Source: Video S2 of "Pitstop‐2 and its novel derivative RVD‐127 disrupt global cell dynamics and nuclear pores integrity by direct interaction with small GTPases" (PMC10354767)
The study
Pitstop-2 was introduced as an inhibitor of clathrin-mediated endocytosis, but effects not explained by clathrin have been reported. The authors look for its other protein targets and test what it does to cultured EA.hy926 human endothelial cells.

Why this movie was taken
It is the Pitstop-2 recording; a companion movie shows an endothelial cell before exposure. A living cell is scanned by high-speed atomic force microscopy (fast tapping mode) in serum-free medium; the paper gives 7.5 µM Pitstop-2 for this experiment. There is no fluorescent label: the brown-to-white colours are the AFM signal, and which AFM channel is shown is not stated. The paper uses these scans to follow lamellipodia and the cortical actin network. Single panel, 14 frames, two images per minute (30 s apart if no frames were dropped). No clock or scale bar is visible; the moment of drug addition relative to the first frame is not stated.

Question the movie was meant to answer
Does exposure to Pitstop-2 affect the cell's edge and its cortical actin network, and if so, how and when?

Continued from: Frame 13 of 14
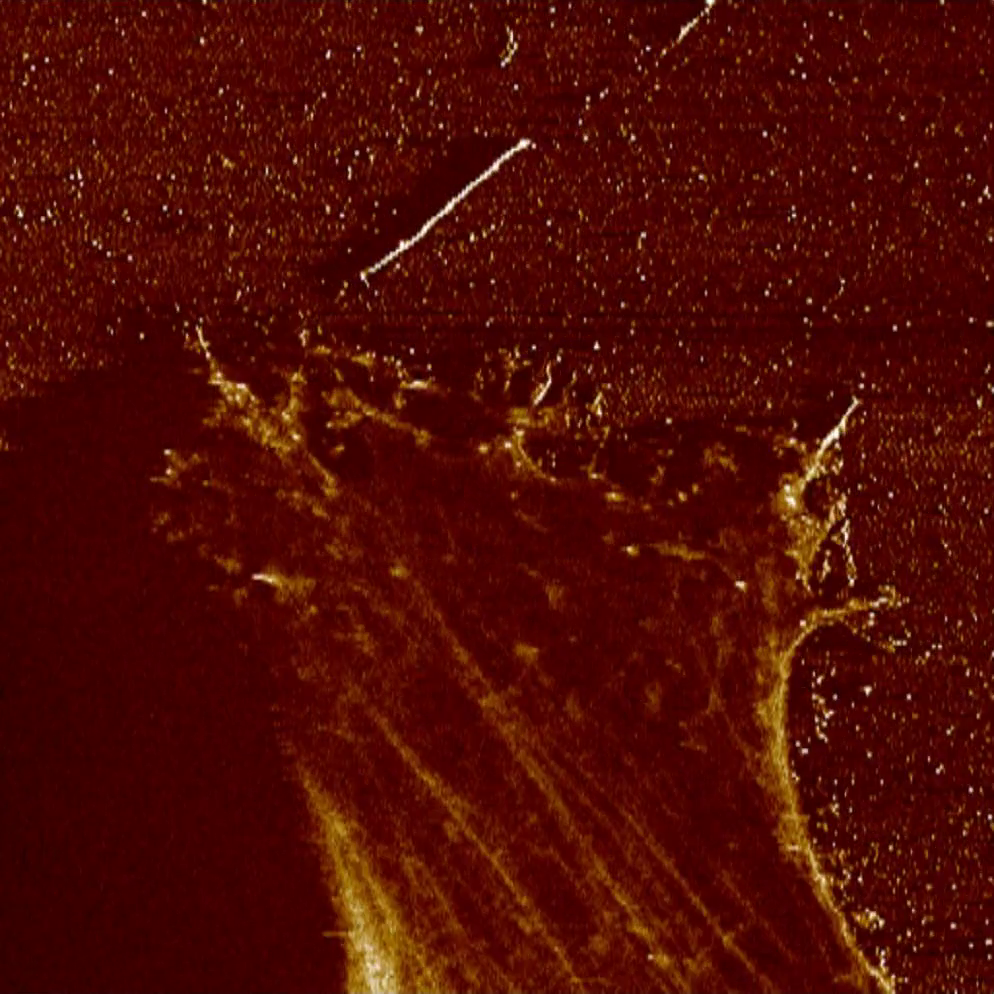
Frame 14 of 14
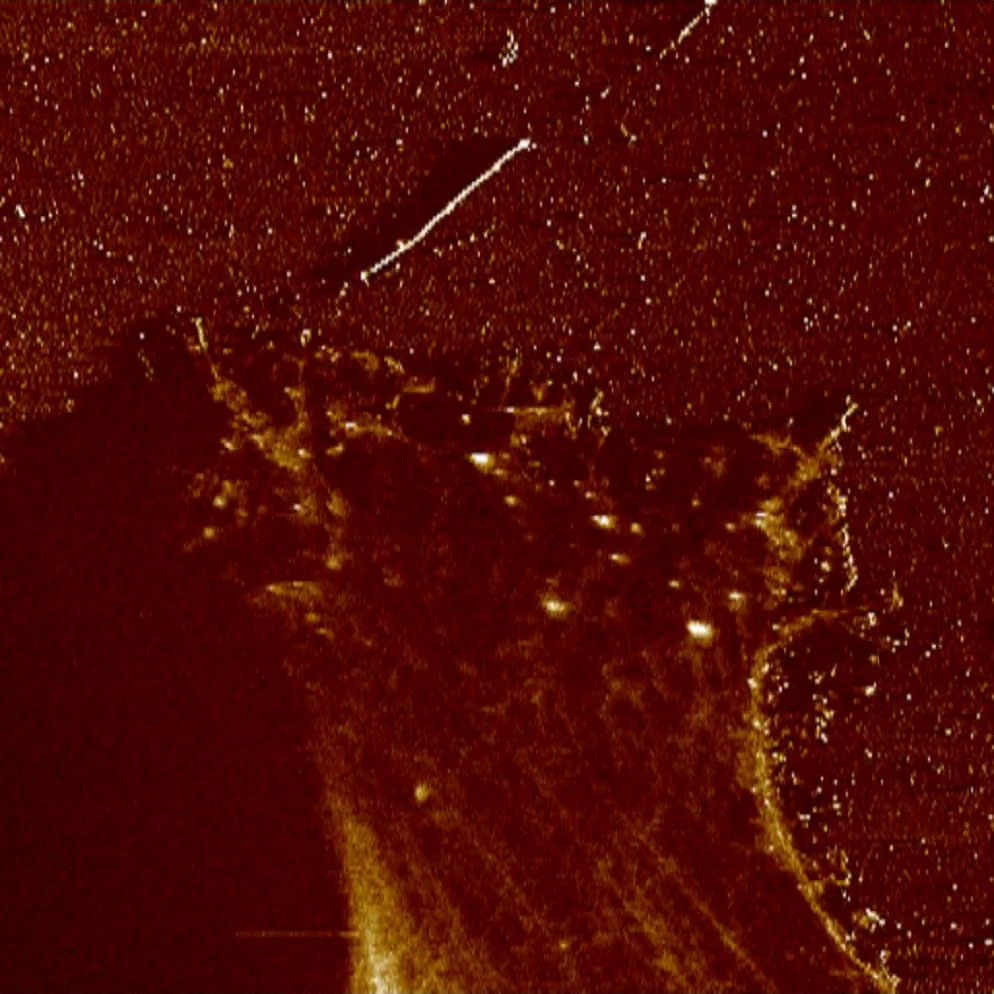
The cortex has crossed from thinning to near-complete loss of its visible bundles. Within one scan, the long strands through the mid-body have given way to a faint, patchy mesh, with only blurred traces toward the base. The substrate and its retraction thread keep their signal, so a duller tip is an unlikely cause, and the mid-body still gives more signal than places where the tip has lost contact. Disassembly is most probable, though a softened cortex could hide deeper fibres, and some blank patches behind the front may simply not be touched.

Bright, compact foci have become prominent behind the front, some near former edge strands. They may be collapsed actin, small blebs or vesicles; without a label these cannot be separated.

After relaxing, the far-flank arc has jumped inward again by about two percent of the field width, the upper part of the near cable has followed, and the corner knot has withdrawn while its tethers thin. Residual contraction, or elastic recoil as adhesions weaken, still pulls the edge in even with few bundles left to see.

Overall, ruffling failed first, cortical flow stalled next and the bundles vanished last, in a cell that ruffled continuously before exposure. This fits Pitstop-2 disrupting actin, although one cell cannot establish the mechanism or exact delay.

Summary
The endothelial cell's shape depends on actin assembly pushing its thin margin outward, actomyosin bundles pulling inward and adhesions holding both. Times assume 30 s frames counted from frame 1, not from drug addition. The companion pre-exposure movie shows this same cell, with broad ruffles at its margin in all 15 scans and a cortex that slid rearward.

At 0 min the cell still had a ruffled margin and a densely bundled cortex. By 0.5–1 min the broad ruffles had collapsed to thin ridges, and they never returned. By 2 min the front carried fixed spikes, probably retraction fibres, body signal fell below its pre-exposure range, and rearward sliding of the cortex had almost stopped. The far flank bowed inward from the first scans, by more than 4% of the field width at 5 min. At 5.5 min both flanks relaxed outward slightly. From 5 to 6.5 min most visible bundles disappeared, and in the last scan compact foci stood out behind the front and the far arc lurched inward.

Protrusion thus failed first, flow next and cortical bundles last. Actin disassembly is the likeliest explanation for the last step, although a softer cortex could also hide filaments from the tip. The smooth area beside the cell, and the dark wedge beside the near cable, are probably places where the tip lost contact, not a lamella or a hole in the cortex.

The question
Yes for this cell, with limits. Against its own pre-exposure recording, broad ruffles are lost by frames 2–3, rearward flow stalls by frame 5, and visible bundles nearly vanish across frames 11–14. The edge and cortex therefore both change, in that order, within 6.5 minutes. In the paper's transmitted-light movie, another cell also lost its ruffles within about a minute of the Pitstop-2 label appearing, and motion increased again after washout, while a solvent-treated cell went on moving. Pitstop-2 as the cause is therefore well supported.

The exact delay remains unknown because addition is not marked here, only one scanned cell is shown, and no solvent control was scanned by AFM. Overall signal also fell, exaggerating the loss, but the substrate thread stayed sharp in frame 14. The movie does not show the target. Pitstop-2 has effects beyond the clathrin site it was designed for (PMC4021354) and immobilised a surface protein in other cells (PMC3448704), so Rac, Arp2/3, myosin and membrane effects all remain open.

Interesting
1. Cortical flow stopped at about 2 min while both flanks kept creeping inward. Retrograde flow depends on actin turnover in other cells (PMC5299216), so blocked assembly could stall the network while edge cables still pull. I am confident of the stall, not its cause. Actin speckle imaging with timed drug addition, with and without blebbistatin, would test this.

2. The far arc deepened, relaxed outward as the bundles thinned, then lurched inward. Residual myosin tension, tension loss and elastic recoil as adhesions weaken may follow one another. Traction force microscopy with labelled paxillin would separate these. Bright foci stood out after the bundles went; they could be collapsed actin, blebs or vesicles, which correlated AFM and fluorescence would distinguish.

3. Bundle loss was uneven: gradual, with a brief brightening at 4.5 min, then abrupt after 5 min. This could reflect a threshold in crosslinking or tension, or sudden softening. I am moderately sure of the timing, given the dimming. Repeated recordings with vehicle controls, stiffness mapping and live actin imaging would distinguish these.

